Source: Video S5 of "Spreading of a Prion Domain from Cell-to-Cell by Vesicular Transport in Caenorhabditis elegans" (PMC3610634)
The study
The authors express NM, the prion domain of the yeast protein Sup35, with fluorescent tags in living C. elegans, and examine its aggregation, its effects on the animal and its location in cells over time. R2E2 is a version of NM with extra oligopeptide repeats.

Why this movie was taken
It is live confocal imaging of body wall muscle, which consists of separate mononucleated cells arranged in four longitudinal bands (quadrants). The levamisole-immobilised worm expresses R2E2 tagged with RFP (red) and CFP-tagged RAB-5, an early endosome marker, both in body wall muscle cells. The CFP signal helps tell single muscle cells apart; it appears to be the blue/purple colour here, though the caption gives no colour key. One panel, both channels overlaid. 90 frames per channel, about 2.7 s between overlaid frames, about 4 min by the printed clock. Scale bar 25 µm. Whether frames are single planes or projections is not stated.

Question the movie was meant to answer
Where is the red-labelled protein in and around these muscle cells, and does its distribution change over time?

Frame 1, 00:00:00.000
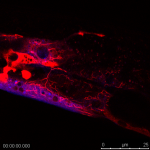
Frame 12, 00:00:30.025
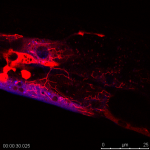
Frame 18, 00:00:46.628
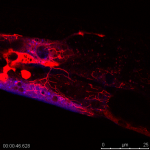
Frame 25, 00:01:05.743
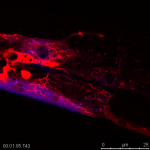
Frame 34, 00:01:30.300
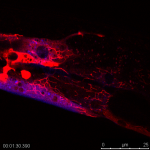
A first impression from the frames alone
One fork apex serves successive R2E2 tubule links. Frames: the first trunk ends at the fork and fades by about 71 s. A side branch from the strand reaches the fork apex at about 107 s, then lets go of the strand at its other end, so the piece changes owner. The link is whole again at about 142 s, parts at the apex at 161 s, is rejoined there by 164 s while a gap opens at the bend, and is finally released by 191 s, leaving a stub on the strand by 197 s. Meanwhile the arch below persists through several focal shifts. Inference: the apex may be a tethered junction, for example at an organelle contact or microtubule crossing, where tubules dock and separate, rather than a random crossing. Alternative: different parts of one continuous tubule dip out of the optical section. This is more specific than general tubule motility, and I do not know of it being described for a prion-domain-bearing compartment.

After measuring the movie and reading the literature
Tubules link and release at a muscle edge
In one worm, two thin tubules carrying a prion-like protein met nearly the same spot on a muscle edge one after the other, but focus shifts hide the handover and nothing shows that the spot is a special anchor.

First, what is missing or speaks against the finding. The idea of a tethered junction needs organelle or microtubule markers, z-stacks and many forks; none can be tested here. There is one fork in one animal, with two links in turn. Both steps of the handover, the trunk's fade and the second link's docking, coincide with focus steps. And the second link opens mainly at the strand end, not at the apex: 20 of 33 frames against 0 of 33 at a strict threshold, 22 against 7 at a loose one.

What is seen: in frames 1-24 a trunk joins the arch corner of the edge muscle to the bright mass. It fades over frames 24-27 (contrast 37 at frame 23, 1 at frame 27). In late frames that best match early focus it is still missing, so its loss is probably real, though the match is imperfect.

The second link did not simply arrive at 107 s. A faint strand crosses the dark gap from frame 24, and its lower part comes into view at frames 37-40 as focus shifts. It then opens and closes at its strand end, unrelated to focus proxies in frames 39-54. The parting at the apex at 161 s is a one-frame dip during a focus step; rejoining is onto a stub 1-2 µm beside the corner. The link is finally released at frames 71-73 at nearly constant focus, leaving a knobbed stub. That single release is the firmest event.

Nothing shows that the corner is special: its persistence (80 of 89 frames) is equalled or exceeded at a quarter of tubule pixels. That the apex is the steadier end is compatible with an anchor, but equally with a mere branch base.

In Video S4 (3 µm stacks) a side tubule meets one strand corner repeatedly, in 3 to 8 bouts depending on threshold; brightness and sharpness explain link strength over the whole movie in part, but not in stacks 1-40. Videos S6 and S7 were viewed only. There is no RFP-alone movie.

The paper says these tubules are lysosomal, dynamic and pass between muscle cells. Fig 6B appears to mark this same fork as a connection between quadrants, statically; no other figure viewed shows exchange or release. In fly muscle, tubular lysosomes extend, retract, fuse and break, with stable and dynamic parts.

Best reading: ordinary tubular-lysosome remodelling partly disguised by focus (about 75%). What remains, on one case, is that a marked crossing may be short-lived. Cause, fusion and passage between cells are untested.

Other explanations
(a) Only focal changes; links stay continuous out of plane: about 17%. For: both handover steps and the 161 s parting coincide with focus steps, and the faint link pre-existed. Against: the trunk stays absent in the best-matched late frames; release at frames 71-73 and flicker at 41-54 in steady focus. Sub-micron tilt of one tubule is not excluded.
(b) Apex is a tethered junction: about 8%. Tests needed are organelle or microtubule markers, z-stacks and many forks; none can be run on this file. For: two links end within 1-2 µm of one corner; the apex end is the steadier end of the second link (0 of 33 strict gaps). Against docking and parting at the apex: gaps lie mainly at the other end (20 of 33); rejoining used a stub beside the corner; corner persistence is equalled or exceeded at 25% of tubule pixels.
(c) A pre-formed thin cell bridge or muscle arm guides tubules to one mouth; not exclusive of the best explanation. Blue along the trunk is only slightly raised (18 against about 13), which bleed-through could give. Cannot be judged.

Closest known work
PMC4574298 (opened in passages): tubular lysosomes in Drosophila body-wall muscle extend, retract, break and fuse; stable interconnected tubules plus dynamic ones that create connections or retract once a connection is broken; needs microtubules. Same: tubule behaviour and tissue type. Differs: fly, no prion domain, no reused docking site in the passages read. What is left as new is only that one marked crossing between quadrants changes its tubule (1 case).
PMC3610634 (source, opened): same tubules and apparently same fork, static.
PMC5412567 and PMC11245118 (abstracts only): ER contacts drive or mark fission of endosomal tubules and lysosomes; not tested here. PMC10501908 (abstract only): autophagic tubular lysosomes in C. elegans.

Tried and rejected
Lateral drift: below 1 px. Bleaching: red mean not steadily falling (26.3 at frame 1, 27.6 at frame 81). Focus as sole cause of the final release and strand-end flicker: not supported; for the trunk fade, second docking and 161 s parting it is not excluded. My earlier statement that both ends break equally often: corrected, the strand end breaks more. My earlier three clean bouts in S4: threshold-dependent, 3 to 8. Junction persistence as evidence for a special apex: rejected. Fixed-path trunk minimum was affected by the nearby link, so a mid-trunk box was used. Motility movies S1-S3 not opened: whole animals, no tubules.

